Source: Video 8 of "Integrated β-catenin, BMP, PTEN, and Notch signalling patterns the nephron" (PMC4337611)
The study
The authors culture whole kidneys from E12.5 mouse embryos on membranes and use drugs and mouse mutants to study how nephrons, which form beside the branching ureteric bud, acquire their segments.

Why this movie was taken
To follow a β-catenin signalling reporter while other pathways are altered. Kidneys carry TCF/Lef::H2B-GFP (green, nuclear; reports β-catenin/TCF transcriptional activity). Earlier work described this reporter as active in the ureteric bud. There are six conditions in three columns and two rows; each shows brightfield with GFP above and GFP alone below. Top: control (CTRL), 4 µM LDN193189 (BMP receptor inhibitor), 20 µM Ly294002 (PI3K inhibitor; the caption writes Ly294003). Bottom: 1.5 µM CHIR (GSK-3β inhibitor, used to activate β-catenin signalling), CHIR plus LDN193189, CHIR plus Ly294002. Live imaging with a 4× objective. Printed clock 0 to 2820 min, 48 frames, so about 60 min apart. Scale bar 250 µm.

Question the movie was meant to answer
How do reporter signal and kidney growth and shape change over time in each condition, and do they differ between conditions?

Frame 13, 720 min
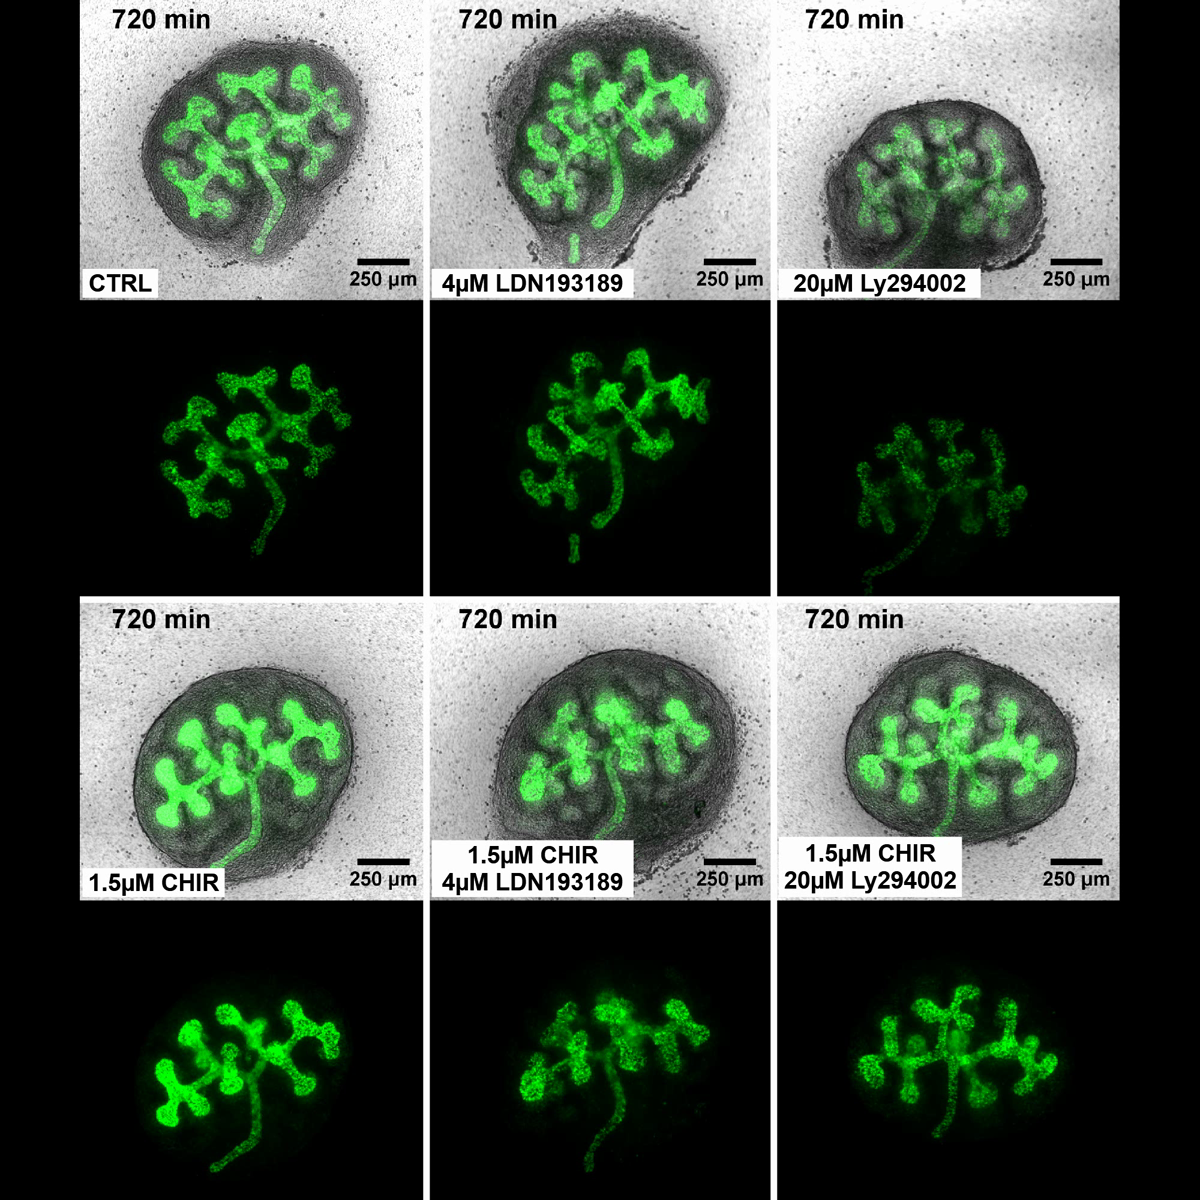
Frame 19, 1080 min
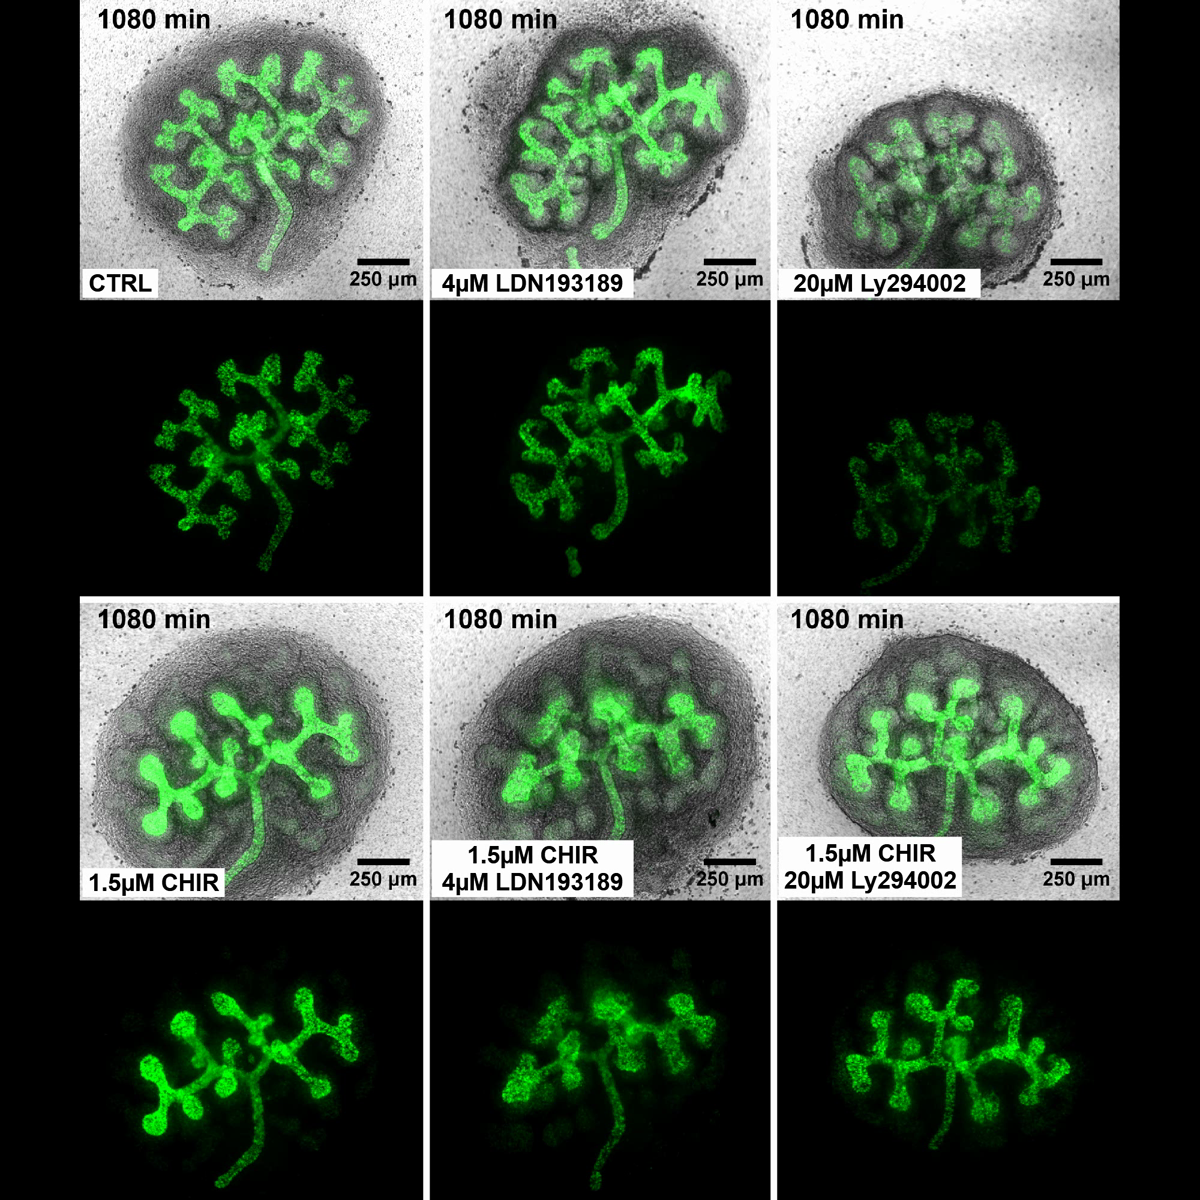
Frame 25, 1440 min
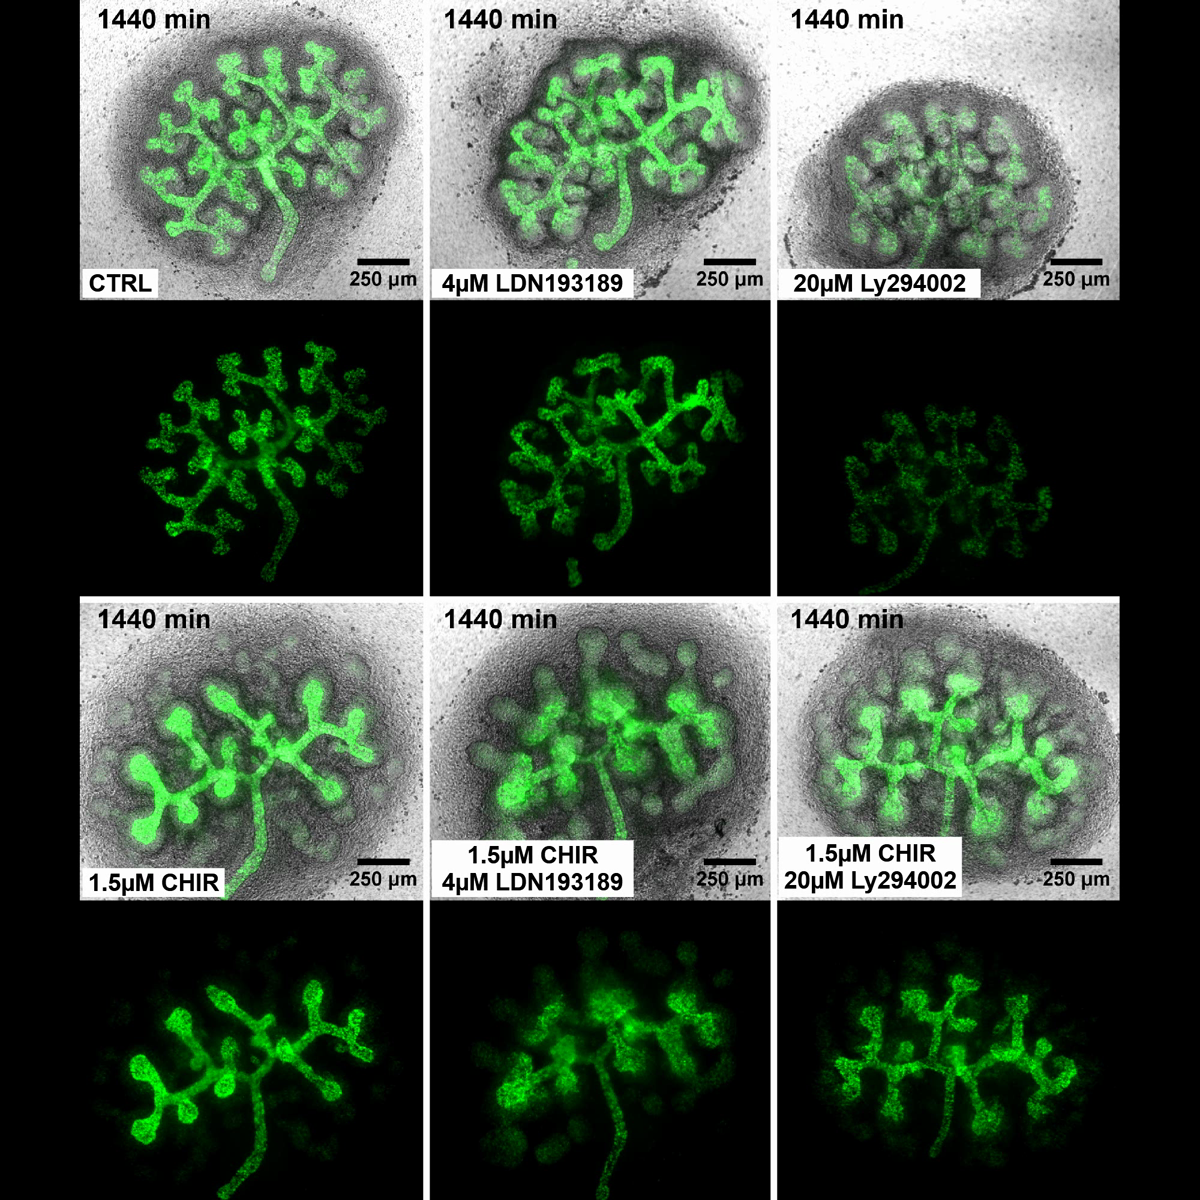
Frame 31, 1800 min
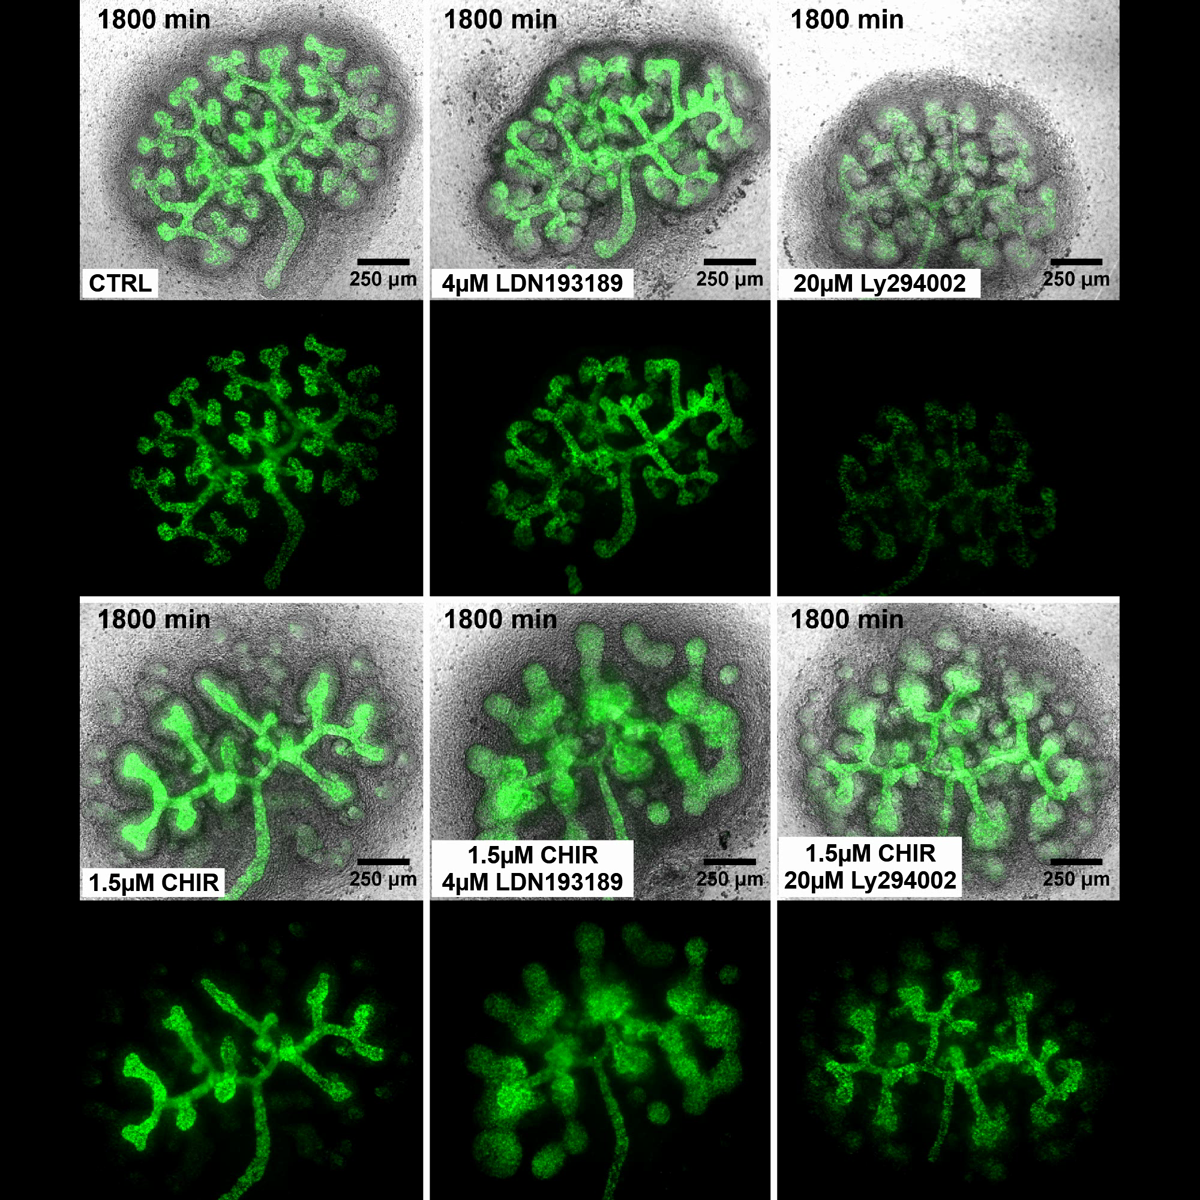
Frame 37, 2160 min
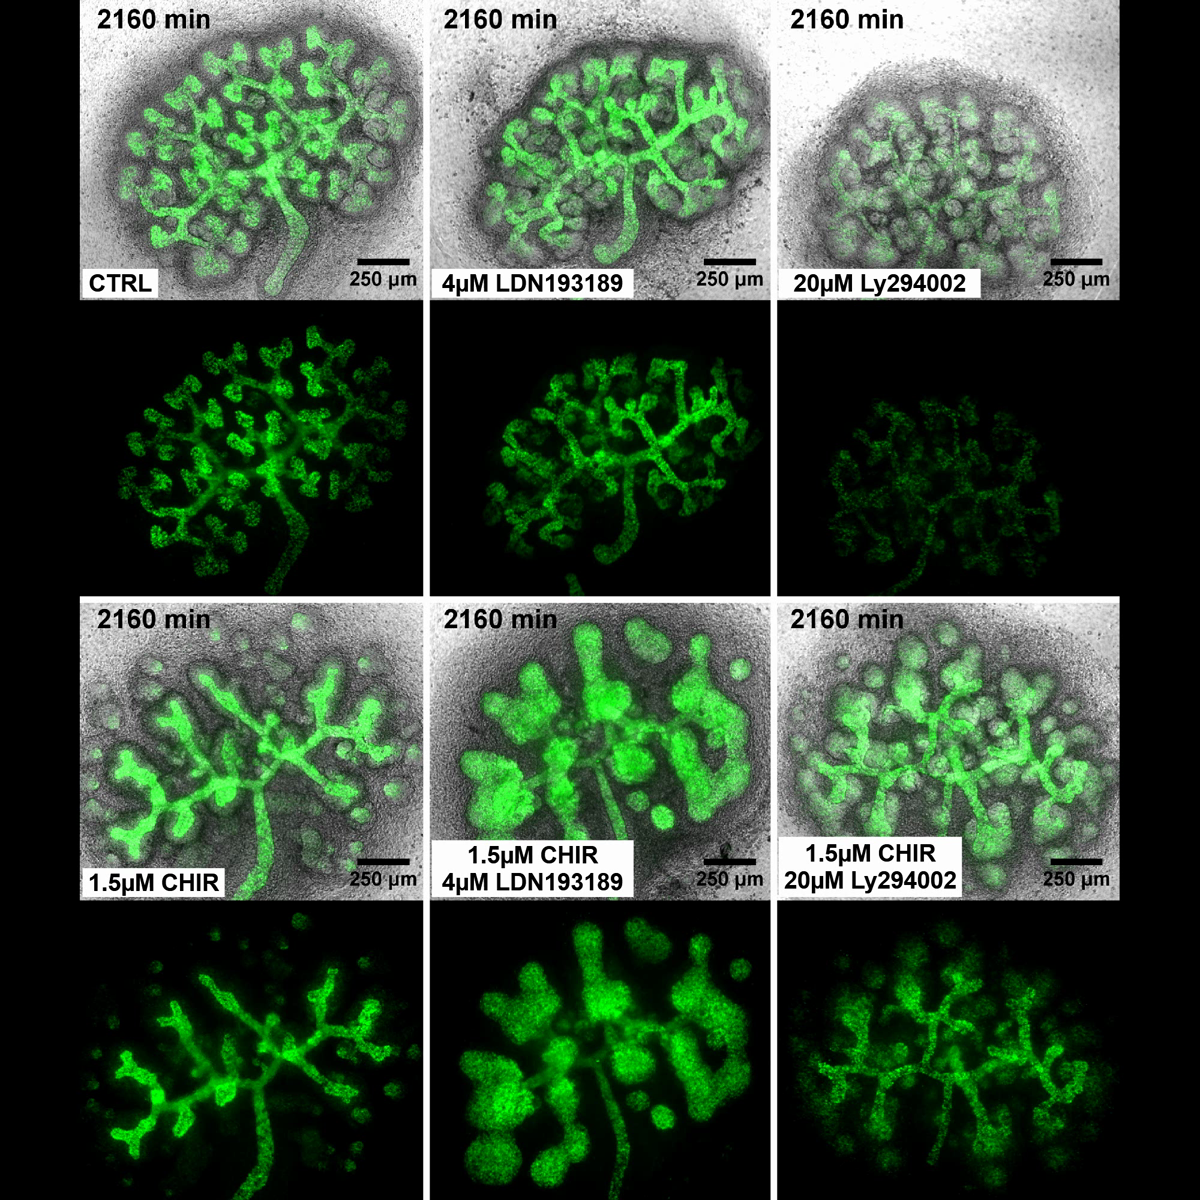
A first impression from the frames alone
With CHIR alone, bodies assemble about 15 h or more before their β-catenin/TCF reporter rises strongly. Seen: pale clusters away from the bud are recognisable by about 1080-1440 min and stay dim. Their TCF/Lef::H2B-GFP rises steeply only after about 1800-2160 min, in many bodies that do not touch each other. Established: CHIR acts directly on GSK-3β, and H2B-GFP needs only a few hours to become detectable. Inference: drug entry and GFP maturation do not easily explain so long a lag. Something else may gate the strong response, such as loss of BMP/SMAD restraint, a change of progenitor state or autocrine Wnt from compacted bodies. CHIR plus LDN193189 reaches similar levels about 10 h earlier, which fits a BMP-dependent gate. The near-common timing in separate bodies suggests a shared clock or medium-wide cue.

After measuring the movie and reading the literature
Ectopic nephron clusters form dim, then brighten late
In one mouse kidney treated with a Wnt-pathway-activating drug, 10 of 11 traceable clusters of nephron-forming cells stayed dim for about 9-21 hours after they could first be followed and then brightened strongly, mostly starting from a concentrated patch, which resembles the dim-then-bright order of a normal nephron.

No stain of the dim bodies, late drug addition or replicate kidney exists, so the cause of the delay is untested. What follows is one kidney per condition.

Under CHIR alone, clusters of nephron-forming mesenchyme become recognisable far from the ureteric bud at about 15-20 h, with faint reporter. Eleven could be traced back; 10 of 11 brighten steeply, from 29-39 h, 9-21 h after each was first followed. The reader's '15 h or more' holds for 7 of 10. Steady accumulation fits worse in 10 of 10, though smooth acceleration fits 3 of 10 best. Onsets spread over about 10 h, so there is no common clock.

The bodies do not brighten evenly. Against a simulated uniform rise, signal is too concentrated at onset in 9 of 10, then fills the body. I withdraw 'off-centre': measured offsets are 0-7 um. CHIR+Ly behaves alike (6 of 7); CHIR+LDN less clearly (4 of 6, with poor tracks).

The order resembles nephron staging. In one untreated nephron the pretubular aggregate is dim at 380-800 min and the distal part bright only at about 1180-1580 min. Burn 2011 found this reporter absent from condensing mesenchyme and nascent nephrons, and the source Methods note low GFP in pre-epithelial cells. In a second CHIR kidney Six2-GFP has largely left peripheral bodies by about 12-16 h, judged by eye. I infer that the bright patch marks a renal-vesicle-like step.

Against a simple staging account, a tree-bound nephron in the same kidney was bright at about 1020 min while its free neighbour took until about 2220 min (one pair, with bud glare), so free bodies may carry an extra delay. Optics may contribute: lineage RFP rises 1.8-fold, against about 10-fold for GFP, in different kidneys with unknown scaling.

A BMP gate is not singled out. LDN advances the median threshold crossing from 40 to 28.5 h (6 and 10 bodies), yet Ly294002, which dims the reporter alone, advances it to 33 h (7 bodies). A slow switch of TCF factors, known in isolated progenitors, also remains possible.

The paper shows the ectopic bodies, end-point reporter and markers and mentions differing dynamics, but none of the figures I opened times onset in CHIR bodies. Video 9 seems to show the same kidneys, so there is no independent repeat. This is a new case of a known kind. A useful test: stain Lef1, Lhx1, Jag1 and pSMAD at 18, 28 and 36 h in replicate kidneys, and add LDN or Ly at 20 h.

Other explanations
1. BMP/SMAD restraint sets the delay (about 15%). For: LDN brings the median crossing forward about 11.5 h (6 against 10 bodies, one kidney each); BRE-LacZ and pSMAD in the medial segment of normal nephrons. Against: Ly294002, which dims the reporter alone and which the authors treat as mimicking raised BMP signalling, also advances it about 7 h (7 bodies). LDN may simply give larger or earlier aggregates. Needed test, late LDN with pSMAD staining, cannot be run here.
2. Slow TCF7L1/L2-to-TCF7/LEF1 switch at a low CHIR dose (about 12% as main cause; may underlie the staging account). For: the switch is documented in isolated progenitors at 5 uM, with 1.25 uM a maintenance dose; Axin2 and Lef1 respond weakly at 1.5 uM. Against: induction in those cells is seen within 24 h; no such stain in dim bodies.
3. Slow stable-GFP accumulation, proliferation, thinning or focus (about 15%). For: lineage RFP in CHIR bodies rises, median 82 to 146; an exponential fits 2 of 10 bodies best; nuclei look sharper as tissue flattens. Against: 1.8-fold RFP against about 10-fold GFP, though in different kidneys and scalings; a straight line fails in 10 of 10; concentrated start in 9 of 10.
4. Shared clock or medium-wide cue (about 3%): onset spread about 10 h in 10 bodies.

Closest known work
Nearest outside paper: PMC3070816 (Burn 2011, passages opened): TCF/Lef:H2B-GFP, BAT-gal and TOP-gal absent from condensed mesenchyme and nascent nephrons. Same: this reporter is silent or weak at aggregate stage. Left as new: under CHIR, bud-free bodies also stay dim for 9-21 h, then brighten from a concentrated patch (9 of 10 bodies, one kidney). PMC4337611 (source, opened): same bodies and reporter, low GFP in pre-epithelial cells; no onset timing for CHIR bodies. PMC7924951 (Guo 2021, passages opened): CHIR dose-dependent TCF/LEF switch in isolated progenitors; a possible mechanism, no reporter movie. PMC11463967 (2024, passages opened): mutant-cell exclusion 6-12 h after high CHIR; aggregation needs TCF-binding beta-catenin, so dim bodies cannot be assumed TCF-silent. PMC11463962 and PMC3017038: abstracts only.

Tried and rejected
Gain step: none in panel totals or p98. Constant accumulation: straight line worse than hinge in 10 of 10, but smooth acceleration not rejected. Compaction alone: integrated GFP rises strongly in 9 of 10. Uniform brightening plus noise: rejected in 9 of 10 by simulation with an assumed noise model; the same test is weaker in CHIR+LDN (4 of 6). Off-centre start, claimed in my first draft: withdrawn, offset 0-7 um. Apparent shrinkage of half-maximum area before onset: dim frames are noisy, not used. Global brightening: RFP rise 1.8-fold, cannot be excluded as a part. Synchronous cue: about 10 h spread. Automatic tracks in CHIR+LDN and CHIR+Ly were mostly tree-bound, so 6 and 7 peripheral bodies were hand-chosen; in a check four of six LDN tracks had the peak about 40 um off (neighbouring tissue), so that comparison is poor. Six2-GFP p99 was floored by printed labels; judged by eye.

